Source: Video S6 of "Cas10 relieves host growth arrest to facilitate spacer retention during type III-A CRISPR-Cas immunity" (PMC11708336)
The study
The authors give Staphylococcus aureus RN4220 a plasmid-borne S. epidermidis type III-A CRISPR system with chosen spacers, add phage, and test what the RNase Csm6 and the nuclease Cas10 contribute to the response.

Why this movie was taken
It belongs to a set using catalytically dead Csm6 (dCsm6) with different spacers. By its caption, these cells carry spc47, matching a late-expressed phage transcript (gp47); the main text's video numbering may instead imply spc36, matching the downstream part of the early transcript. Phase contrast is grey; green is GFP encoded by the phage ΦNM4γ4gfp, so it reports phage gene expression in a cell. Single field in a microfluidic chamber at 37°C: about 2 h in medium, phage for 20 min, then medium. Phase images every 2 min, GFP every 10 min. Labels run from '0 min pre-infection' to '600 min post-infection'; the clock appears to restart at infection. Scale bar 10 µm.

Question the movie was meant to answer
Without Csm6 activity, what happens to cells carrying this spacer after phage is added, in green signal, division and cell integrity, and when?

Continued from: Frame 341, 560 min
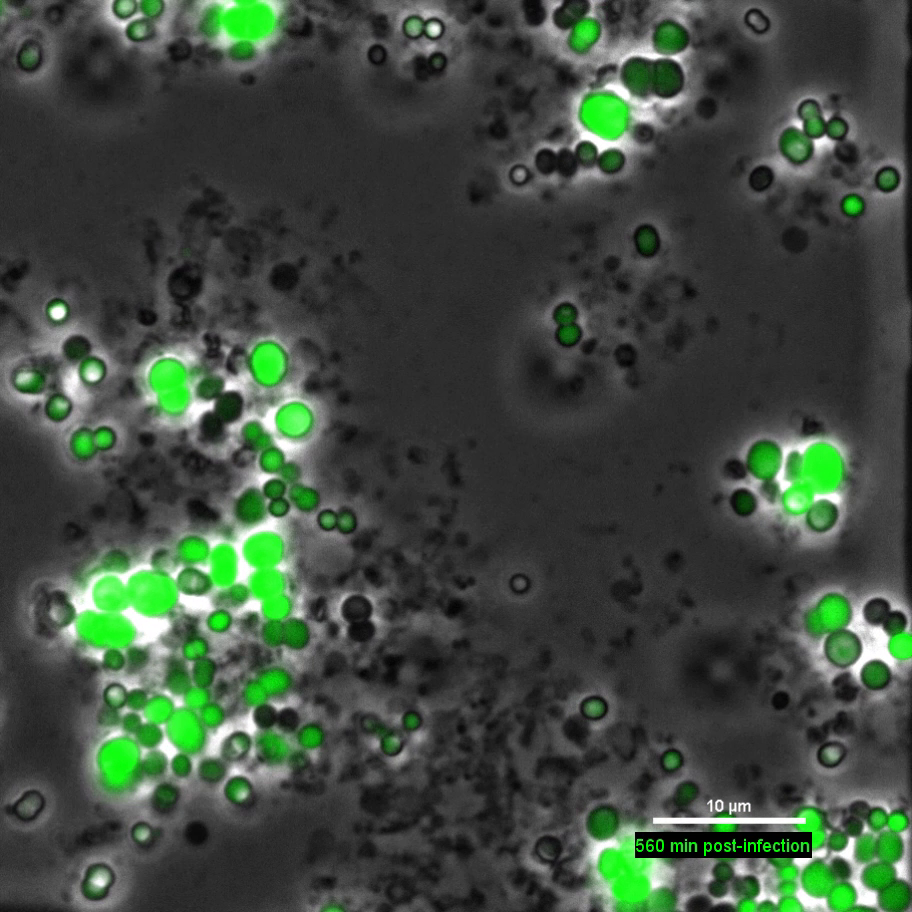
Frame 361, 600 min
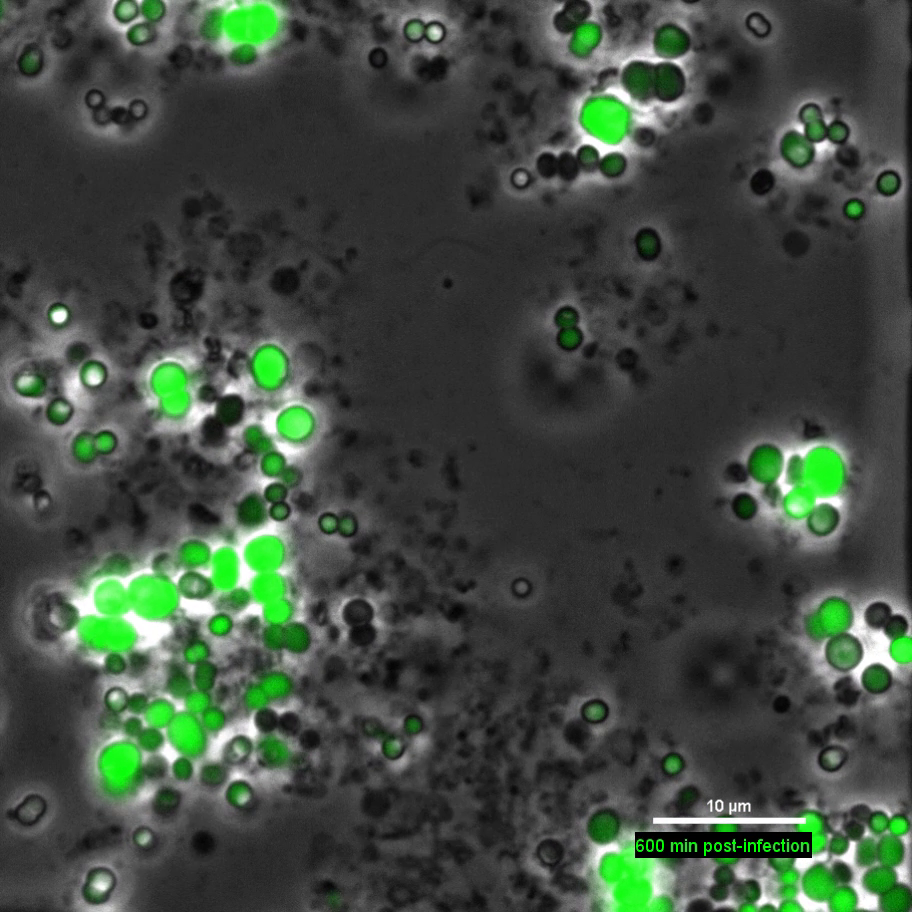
By ten hours, the surviving infected cells remain stalled rather than recovering, while smaller neighbours keep losing integrity. By about 580 min one small cell in the chain joining the left and large clusters disappears. A small cell on the large cluster's lower-right flank loses its GFP between 590 and 600 but leaves a dark remnant, as expected after leakage through a breached envelope. The swollen giants, two-lobed cell and small central pair keep their size; the two-lobed cell and central pair dim by roughly another 15%, so any new GFP no longer makes up for its loss.

A GFP-negative tetrad that appears near the upper left by 574 min was probably carried in by flow, so it is not regrowth. By 600 at least one member is a dark remnant, showing damage without detectable phage expression, cause unknown.

With dCsm6, then, widespread GFP was followed by failing division, lysis from about 90 min and a long, staggered decline. Cas10 may have delayed death in some cells, but it neither prevented phage expression nor visibly restored growth. The disputed spacer remains unresolved.

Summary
The plasmid-borne Cas10-Csm complex recognises phage transcripts; from other work, this activates Cas10's DNase and cyclic oligoadenylate synthesis. With Csm6 dead, that second signal cannot trigger RNA degradation, leaving defence mainly to DNA cutting. Before phage arrived, cell number doubled about every 50 min as attached clusters grew. Phage GFP was first faintly visible at 30 min, in over half the cells at 40 min and in about nine in ten by 80 min, while division slowed and many cells enlarged. Lysis began at about 90 min, cell by cell, leaving ghosts and debris. GFP then reached cells that had stayed dark in cluster cores (120-150 min, the bottom-edge core by 210-240), probably through phage released by the first lysis. Total GFP peaked at about 160 min. The central cluster was mostly debris by 240 min and most of the bottom-edge cluster's left half by 398. At 600 min scattered, slowly fading GFP-positive cells remained, some of them giants, with no regrowth. Cas10 may have delayed death, but it did not restore growth.

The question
Without Csm6 activity, infected cells here accumulate phage GFP, largely stop dividing and progressively lyse; no growing GFP-negative population replaces them by 600 min. The companion movies, one field each, show what that costs. With active Csm6 and spc47, GFP is just as widespread at 40-80 min, but GFP-positive cells mostly stay intact and GFP-negative cells multiply around them and fill the field; the same happens with active Csm6 and Cas10's DNase dead. With this late target, Csm6 therefore appears able to save the population without Cas10's DNase, whereas Cas10's DNase alone does not. This agrees with work in which Csm6 matters most for late or weakly transcribed targets and is dispensable for strongly expressed ones (PMC9762709). Dead Csm6 is no handicap with the early spc15: almost no GFP appears and the cells grow to confluence. What remains open is how much Cas10 contributes here, since no no-spacer movie is available. The spacer is also uncertain: the dCsm6 movie labelled spc36 shows bright GFP by 30 min and mostly lysed cells by 130-180 min, faster than here, the reverse of what an earlier target should give. The two labels may be swapped, as the main text implies, though phage dose or display scaling could differ. If so, this movie shows spc36, and the spc47 comparison belongs to that faster-lysing movie; with active Csm6 and spc36, GFP stays weak and cells regrow from about 180-240 min, so the conclusion about Csm6 holds either way.

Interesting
1. Some infected cells become giants and persist for hours (upper-right and large clusters, 240-600 min); one pinches into two lobes but does not separate. Growth without completed division could reflect Cas10 DNA damage or a phage block on division; in another type III-A system, Cas10's DNase cuts host DNA indiscriminately and kills the cell (PMC11610955). The swelling is clear; its cause is a guess. Test with DNA, FtsZ and SOS reporters, dead Cas10 plus dead Csm6, and a no-spacer control.

2. Cluster cores express GFP later than rims, most clearly in the bottom-edge cluster (dark core at 60 min, mostly positive by 240). Outer cells may adsorb phage and shield inner ones until local lysis. The delay is clear, shielding moderately likely. Test with labelled phage, dispersed cells, or antiserum added after adsorption to block reinfection.

3. Intact survivors fade together, losing about 40% of their GFP between 440 and 600 min, whereas dying cells lose it within a 10 min sample. Net GFP accumulation has therefore ended in them, fitting a stalled state plus bleaching or slow protein loss; uniform fading is not evidence of leakage or phage clearance. The fading is measured, its cause open. Test with a bleaching control, propidium iodide, phage-DNA labelling and phage lysis mutants.

